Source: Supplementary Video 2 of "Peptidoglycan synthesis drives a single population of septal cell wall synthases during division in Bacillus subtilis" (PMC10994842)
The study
The authors follow single molecules of PBP2B, a transpeptidase that helps build the septal cell wall, in living dividing Bacillus subtilis, and ask how its dynamics relate to cell wall synthesis and to the treadmilling of the cytoskeletal protein FtsZ.

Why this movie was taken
It is an example of untreated cells under the standard conditions (rich medium, 30 °C). The strain (SH147, Δhag) makes HaloTag-PBP2B as its only PBP2B (100 µM IPTG) plus a low level of GFP-FtsZ, used separately to find septa. The cell stands upright in an agarose micro-hole, so a single division septum is seen end-on in the imaging plane. The grey signal is HaloTag-PBP2B, sparsely labelled with JFX554 dye (250 pM) so that individual spots can be seen; most copies are unlabelled. 561 nm ring-HiLO illumination, 500 ms exposure, one frame per second; the printed clock runs from 00:00 to 02:28 (min:s). Scale bar 1 µm.

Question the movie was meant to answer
How do labelled PBP2B spots at the septum behave over time, in position and in brightness?

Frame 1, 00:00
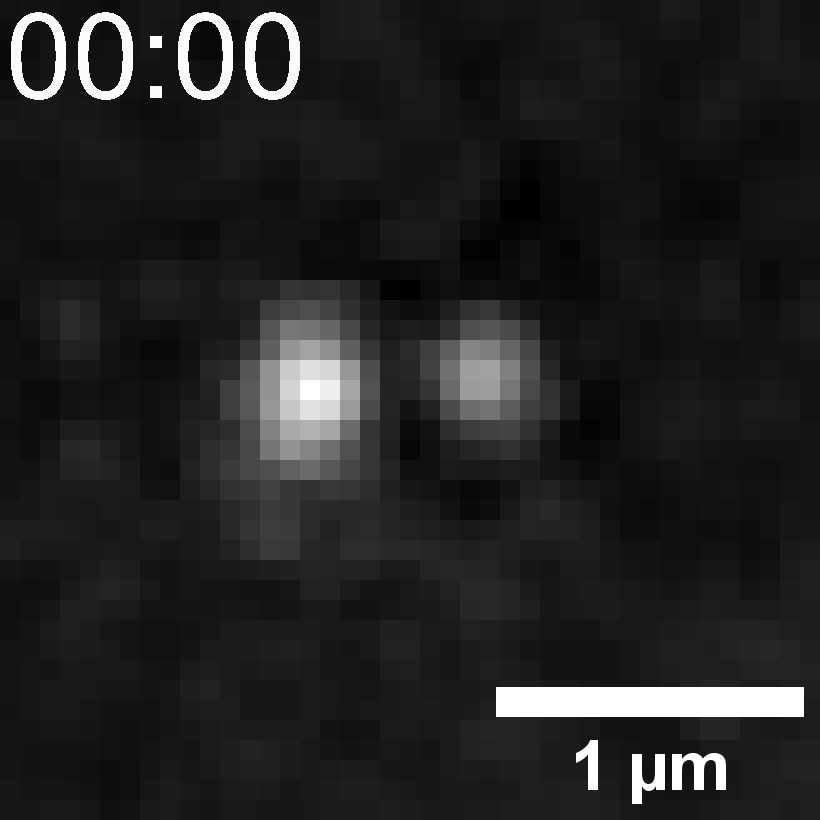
The system is the division machine of *B. subtilis*, which builds a cross-wall inward from the cell's edge. PBP2B is anchored in the membrane, and its outer domain cross-links new peptidoglycan strands, which its partner FtsW is thought to polymerise. On the cytoplasmic side, FtsZ filaments treadmill around the division site and help organise the synthases. In some other bacteria, septal synthases move processively around the ring, driven by synthesis, by FtsZ treadmilling or by both. Following single PBP2B molecules asks which applies here, and whether they also pause, diffuse or leave.

At this moment at least two labelled PBP2B spots are held at the septum, about 0.55 µm apart. That spacing fits two sites on one septal ring, probably on different sides of it, although the ring itself is unseen because most PBP2B is unlabelled. Both stay compact through a 500 ms exposure, which argues for molecules bound in the division machinery, since freely diffusing membrane proteins would smear out. One spot is roughly twice as bright and elongated, with a faint extension; it may hold two or more labelled molecules close together, or one that moved during the exposure. A single frame cannot show whether either is moving.

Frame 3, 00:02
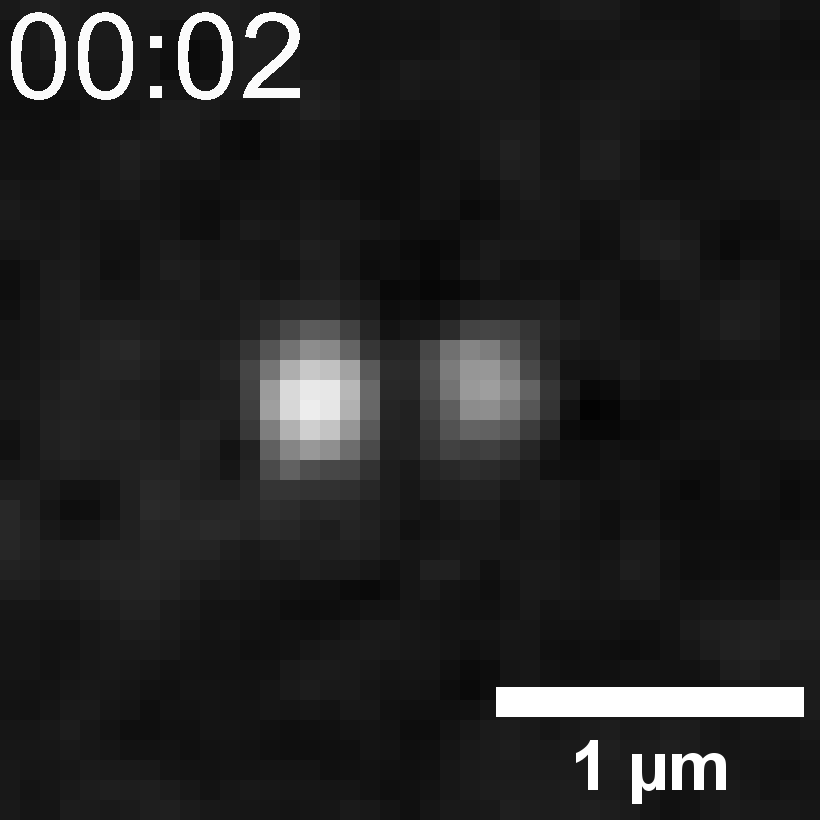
Both PBP2B spots stay bound at the septum over these two seconds, still about 0.55 µm apart and with little change in brightness, so neither shows a clear departure, arrival or bleaching step. Both shift by about 30 nm, in the same direction. Such shifts are larger than the scatter of the spot centres from frame to frame, about 6 nm, so the sites probably really moved. A small movement of the whole cell would carry both alike. Two synthases on opposite sides of the ring, each creeping along it but in opposite senses, would look the same over so short a time.

This therefore does not mean the synthases are immobile. Septal synthases in other bacteria run at about 9–16 nm/s when engaged in wall synthesis (PMC9525312, PMC10994846), and FtsZ treadmilling in *B. subtilis* has a median near 27 nm/s (PMC8079713), so either would cover only tens of nanometres here.

The faint extension beside the brighter spot is gone by 00:01, and the spot itself is rounder by 00:02. The extension was therefore not a lasting part of that site; it may have been a briefly visible, mobile PBP2B, or just noise. The brighter spot's remaining intensity still allows two or more labelled copies there.

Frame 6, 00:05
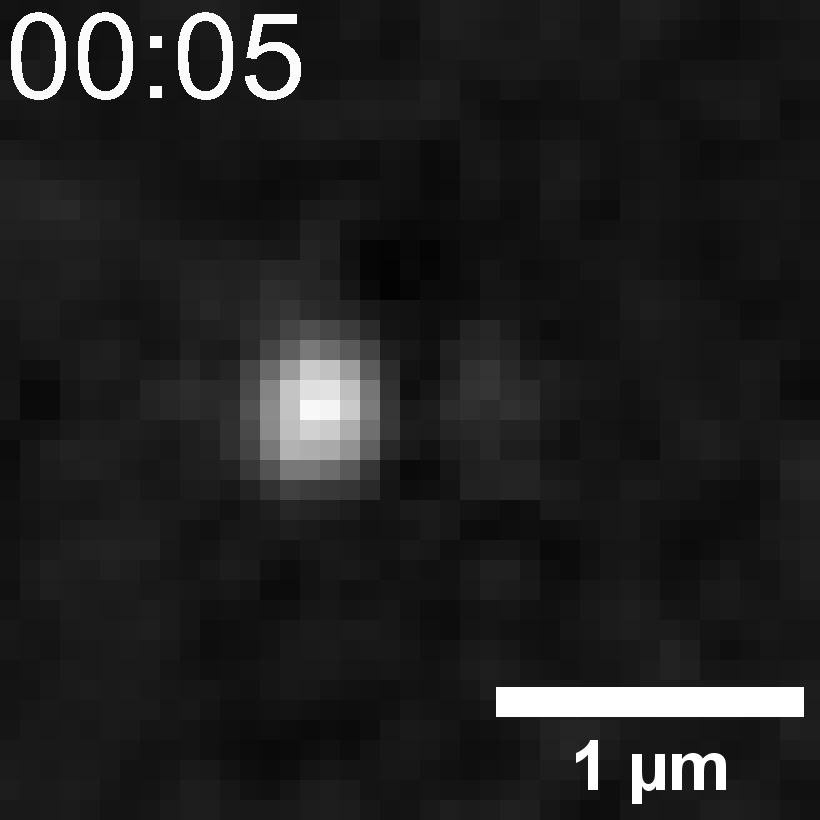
The septum loses one of its two visible PBP2B signals, after both bound sites have begun to move. Between 00:02 and 00:04 the dimmer spot travels about 50 nm and the brighter one only about 20 nm, both broadly at right angles to the line between them. From the start the dimmer has covered about 80 nm, near 20 nm/s, twice the pace of the other. Shared cell movement cannot produce that difference, so at least one PBP2B was probably travelling along the septal ring. If the two sit on opposite sides, moving the same way means circling the ring in opposite senses.

The dimmer spot's brightness is roughly steady through 00:04, then drops almost to background by 00:05, leaving only a faint patch at the same site. A near-complete loss within about a second is what a single labelled molecule would give, through dye bleaching, a dark blink or release of PBP2B from the division machinery. A released molecule would diffuse in the membrane and blur out of view, so this frame cannot separate these causes. The residue may mean the signal ended partway through the exposure, or it may be background.

The brighter spot does not dim, so the loss is local, not a loss of focus. If the lost spot was one dye, the brighter site probably carries about two labelled copies.

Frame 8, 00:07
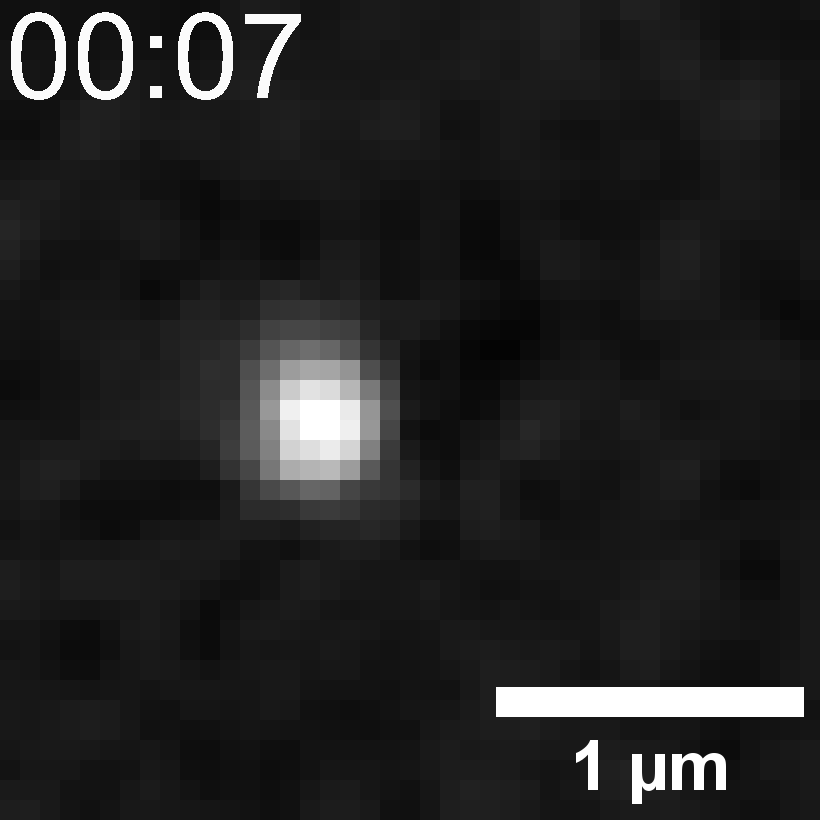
The remaining PBP2B site stays occupied at the septum, while the lost one remains empty: its faint residue is gone by 00:06 and nothing returns by 00:07. A blink of about a second is therefore less likely, but bleaching, a longer dark state and release from the machinery all remain possible.

The surviving spot becomes about a fifth brighter instead of dropping. That change is too small to count as a new labelled copy arriving; dye fluctuation or a slight focus change would explain it. The labelled PBP2B there has evidently neither bleached nor left.

The spot's centre shifts by roughly 40 nm over the two seconds, in the same direction as before and roughly at right angles to the line that joined it to the lost spot. If those two sat on opposite sides of the ring, this direction suits slow travel along it, at about 20 nm/s. The shift is several times the localisation scatter. With no second spot left as a reference, however, cell movement could still contribute.

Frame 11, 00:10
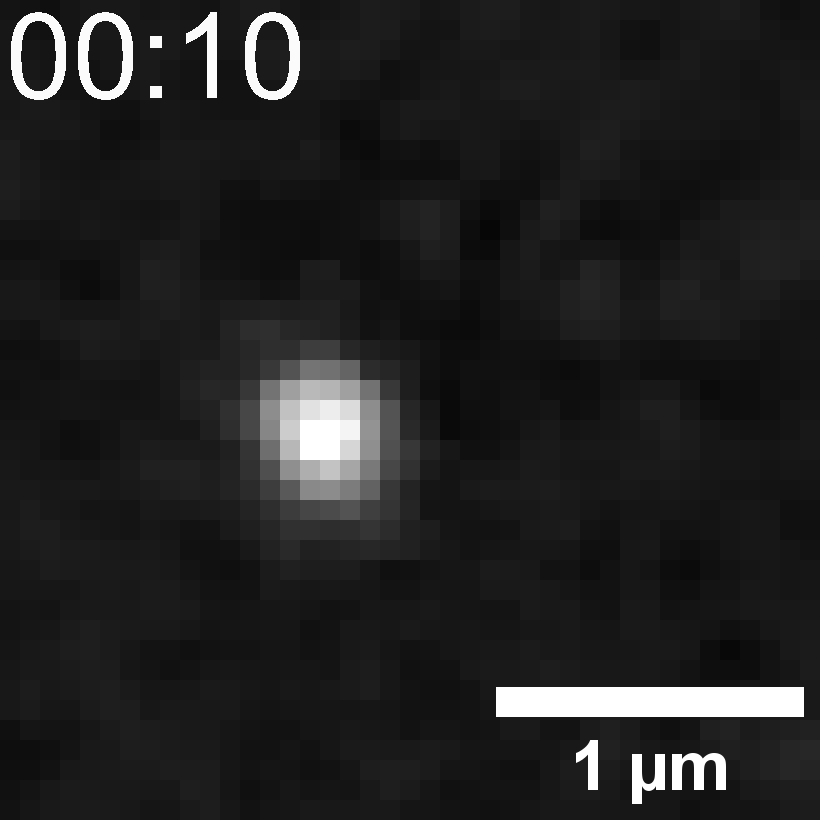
The labelled PBP2B at the surviving site stays bound in the division machinery and may be creeping slowly along the septum. Its spot remains compact, while its centre shifts in small steps in one direction, by about 50 nm in three seconds. Each step is well below a pixel, but together they look more like slow drift than back-and-forth jitter. The rate, roughly 15–20 nm/s, is similar to the earlier estimate and would suit a synthase moving processively. Drift of the upright cell could still produce the same path, and no second spot is available as a reference.

The spot's bright core is slightly smaller by 00:10, but its intensity has not dropped by half, so if it holds two labelled copies, neither has clearly bleached or left. The lost site has now stayed dark for about five seconds, making a short blink still less likely. The faint patches elsewhere are at background level and are not evidence of new PBP2B binding.

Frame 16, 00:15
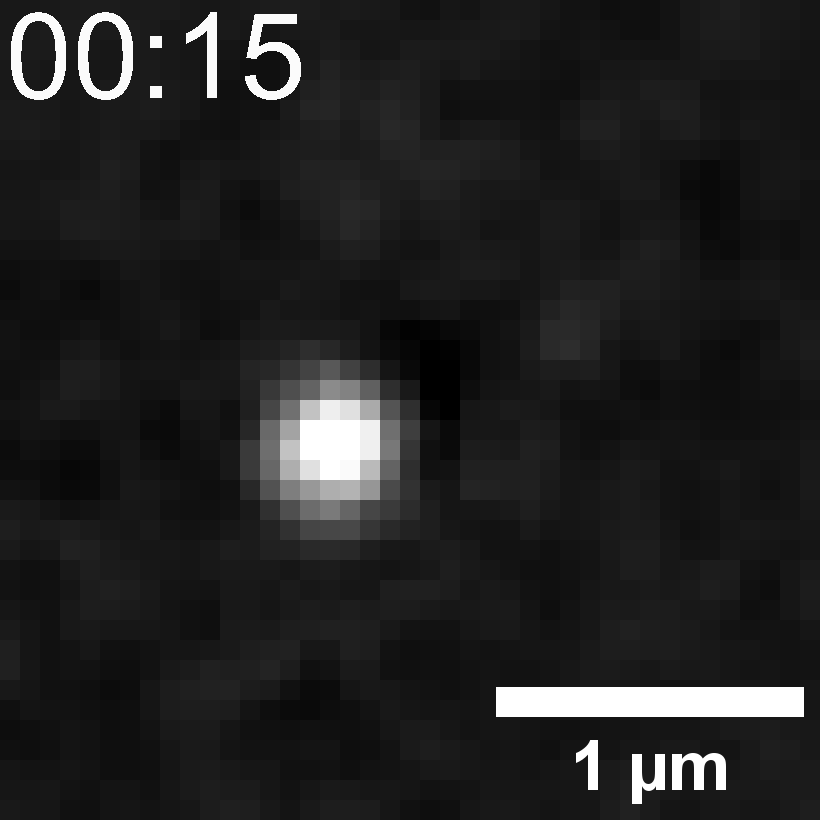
The labelled PBP2B at the surviving site stays bound and keeps travelling the same way, somewhat more slowly. Over five seconds its centre moves about 55 nm, near 10 nm/s, slackening around 00:13–00:14 and then stepping on at 00:15. Since 00:00 the site has moved about 185 nm, at an average of 12–13 nm/s, along a gently curving line. So long a one-way run is far beyond localisation scatter and supports a synthase moving processively along the septal ring. Such a speed resembles that of septal synthases in *S. aureus*, about 15 nm/s (PMC10994846), and is below the usual speed of FtsZ treadmilling. Drift of the upright cell would have to follow the same curve, but without a second spot it cannot be ruled out here.

The spot becomes rounder with a brighter core from 00:13, while its total light hardly changes. The same labelled copies are therefore probably just in sharper focus, with none lost and no new PBP2B joining.

The lost site has now been dark for about ten seconds, which makes bleaching or release more likely than a blink.

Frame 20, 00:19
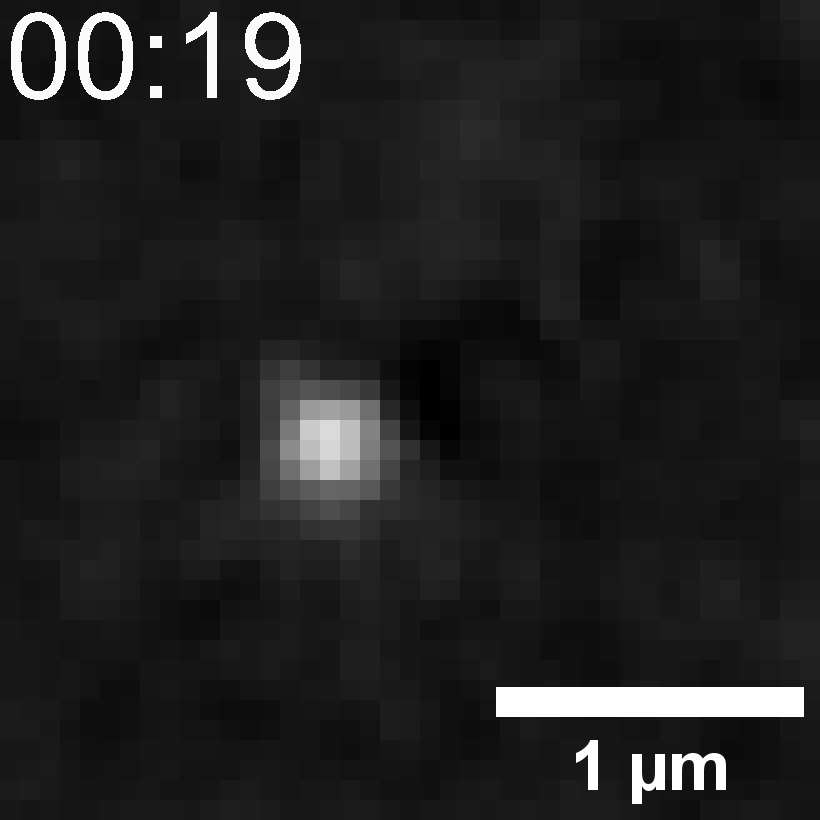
The travelling PBP2B site comes to a halt and then abruptly loses a large part of its signal. Its run of about 190 nm ends at 00:16–00:17. From there the centre edges back by about 20 nm by 00:19, too little yet to call a change of direction. The synthase has at least paused.

Its brightness holds from 00:15 to 00:18, then falls by about 40% within one second. Display saturation hides the exact size of the drop, but the spot's unsaturated flanks dim too, and it does not broaden as it would if the septum had left focus.

A drop of this size fits two labelled copies at this site, one of which bleached, blinked or left the division machinery partway through the exposure, as the earlier brightness comparison suggested. If instead there was only one dye and it switched off partway through the exposure, the site should go dark in the next frame; a lasting half-bright spot would support two copies. Both copies would then have made the run together. The loss comes two seconds after the halt, so the halt was not caused by losing a copy, and the remaining PBP2B is still bound.

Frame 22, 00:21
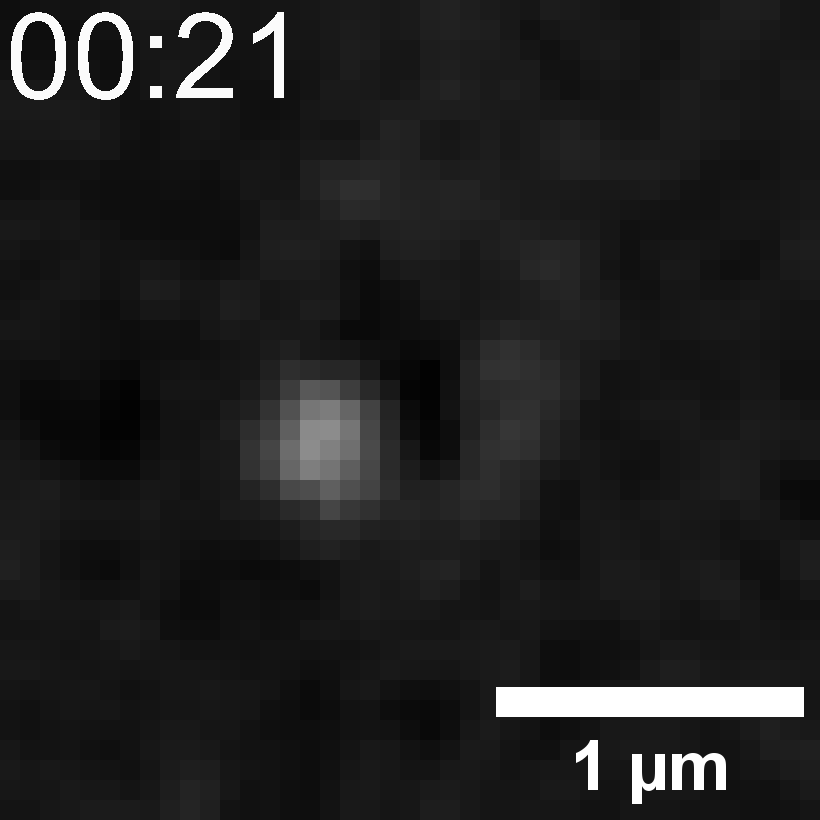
The surviving PBP2B site does not go dark after its sudden dimming, so at least one labelled copy is still bound there. The spot dims again by 00:20, to about half its earlier level, then only slightly by 00:21. One of two dyes switching off during the 00:19 exposure, leaving the other near its own level, would fit best, but gradual dye dimming or a third copy cannot be excluded.

The spot stays compact, and its centre moves a further 25 nm or so away from the turning point of 00:17, in all about 40 nm. The halted synthase may be starting to move back along the ring, though the shift is still small.

A faint, broad haze appears across from the spot at 00:20, and a dim, elongated patch lies about 0.6 µm from it at 00:21. A labelled PBP2B diffusing in the membrane would blur like this, possibly the copy just lost. That is a guess: the signal barely exceeds background, and a molecule arriving from elsewhere or noise would look the same.

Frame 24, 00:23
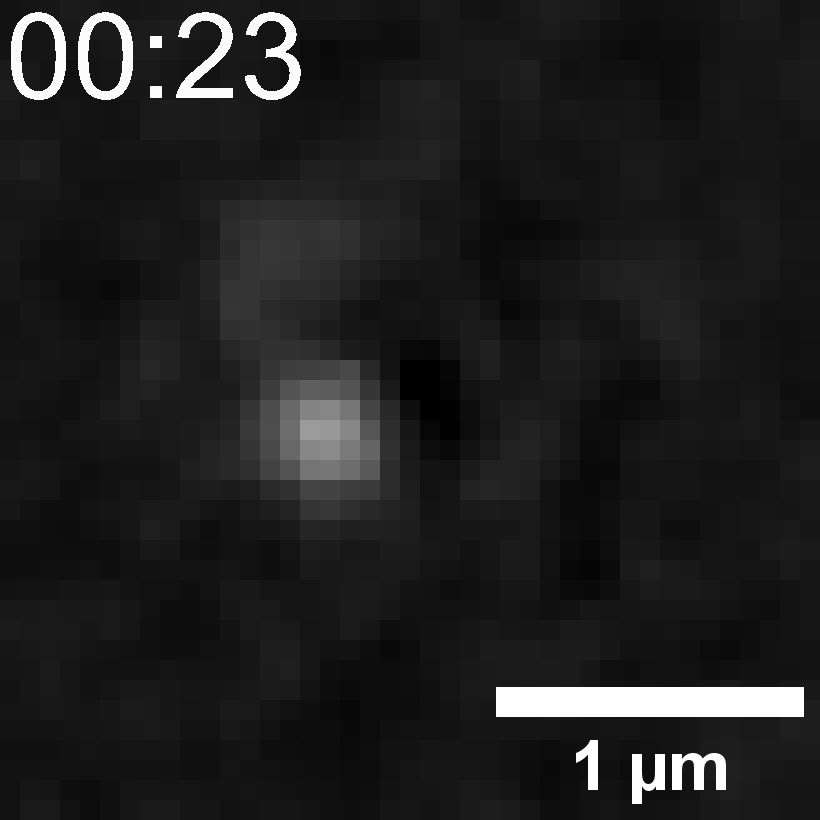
One labelled PBP2B remains bound in the division machinery and is now moving back along its earlier path, while another probably wanders through the surrounding membrane. The bound spot stays compact and keeps roughly its reduced brightness from 00:21 to 00:23. This plateau strengthens the case that one labelled copy is left after the loss at 00:19–00:20. Its centre moves about 35 nm in two seconds, opposite to the run before 00:16. The synthase has therefore probably reversed instead of only pausing.

The faint signal I called a guess at 00:21 now looks less like noise, because a broad patch recurs in each frame at a new place. It lies on the far side at 00:21, shifts by several hundred nanometres along the inferred cell edge by 00:22, then forms a curved smear almost reaching the bound spot at 00:23. Such blurred, rapid movement suits PBP2B diffusing in the membrane, and is far faster than FtsZ treadmilling or synthesis-driven motion. It may be the copy lost from this site, but the frames cannot trace its origin, and the signal remains weak.

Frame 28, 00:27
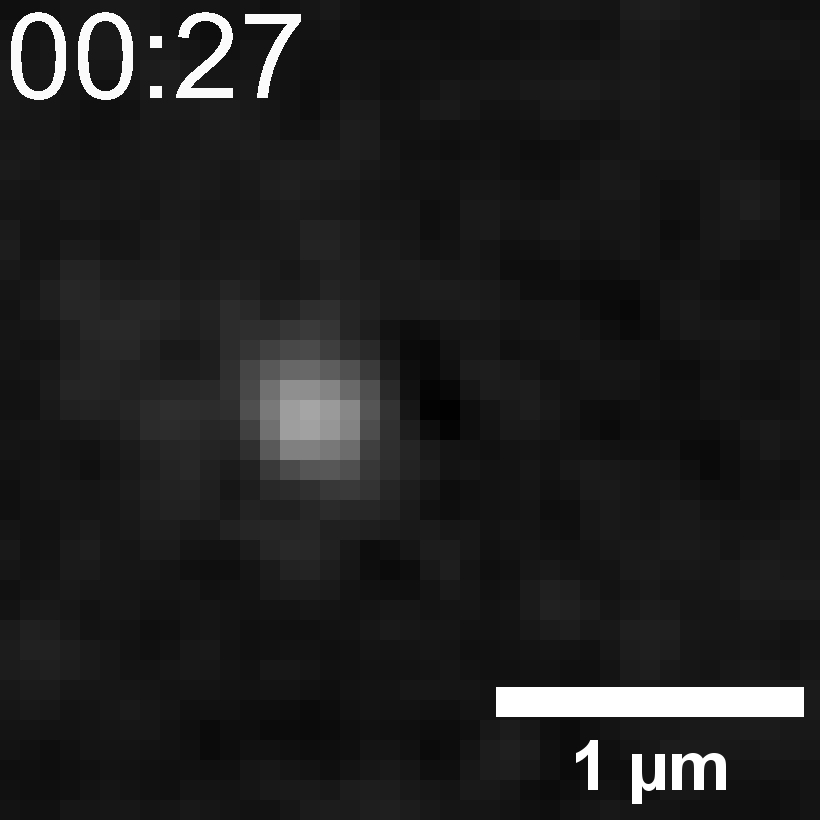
The bound PBP2B travels back along the septum, while the mobile copy seems to linger nearby and then fade as a separate signal. The bound spot's centre moves about 70 nm in four seconds, roughly 17 nm/s, always within some tens of nanometres of the line it followed outward. A whole cell drifting would have to turn round and retrace that line, so a synthase reversing on its track is the better explanation.

The diffuse patch stays within the same few hundred nanometres of membrane from 00:23 to 00:25, tightening slightly at 00:25, so its motion is less free than the frame-to-frame wandering I described at 00:23. It may have been briefly confined or weakly captured. It lies mostly outside the curve of the bound spot's path, as membrane nearer the cell wall would, instead of on the septum's inner edge. By 00:26 only a short extension of the bound spot remains. The molecule could have bleached, diffused out of focus or reached the occupied site.

The bound spot has a somewhat larger bright core at 00:26–00:27, but its signal does not double, so a second copy joining is only a guess; blur overlap or fluctuation is as likely.

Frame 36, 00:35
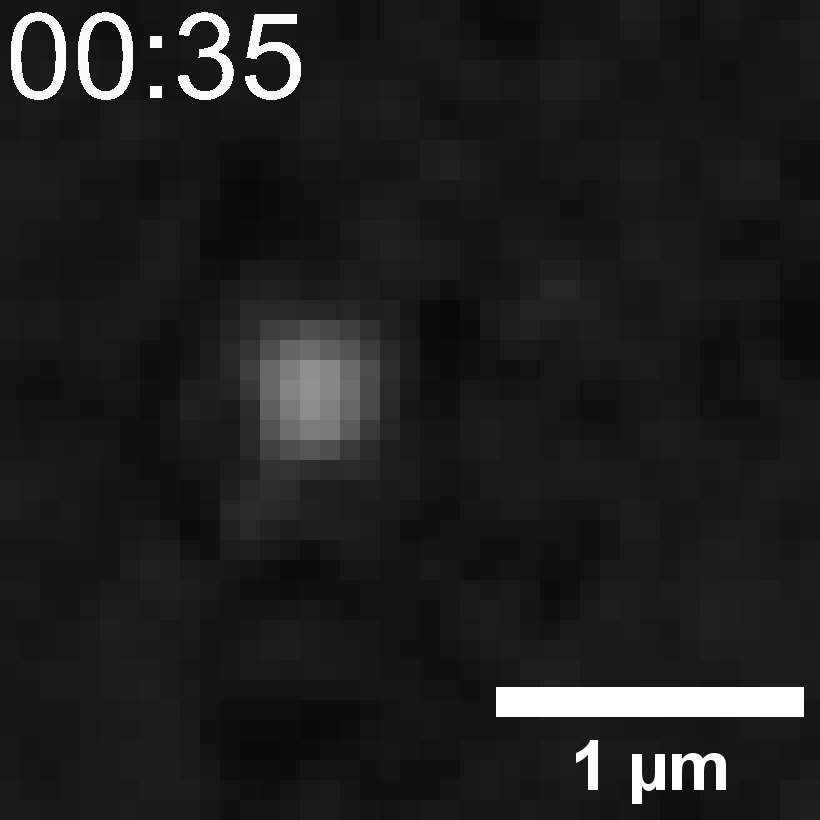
The labelled PBP2B completes its return along the septum and is now within about 15 nm of where it stood at 00:00, still bound after 35 s. Its compact spot moves about 75 nm in eight seconds, near 9 nm/s and mostly after 00:30, in the direction it has kept since the reversal at 00:17. The whole way back, about 190 nm, took roughly 18 s, at an average of 10–12 nm/s, close to its outward speed. Going out and back along one curved line is hard to explain by drift of the upright cell and suits a processive synthase that can reverse.

The larger bright core at 00:26–00:27 is not followed by a lasting rise, which weakens the guess that a second copy joined. The spot varies modestly and is somewhat dimmer at 00:35, but shows no clear bleaching or release step. The reversed movement continues with only one labelled copy visible.

A faint haze at 00:28 and short, weak tails beside the spot at 00:31 and 00:35 might be PBP2B diffusing nearby, but they barely exceed background, so this is a guess.

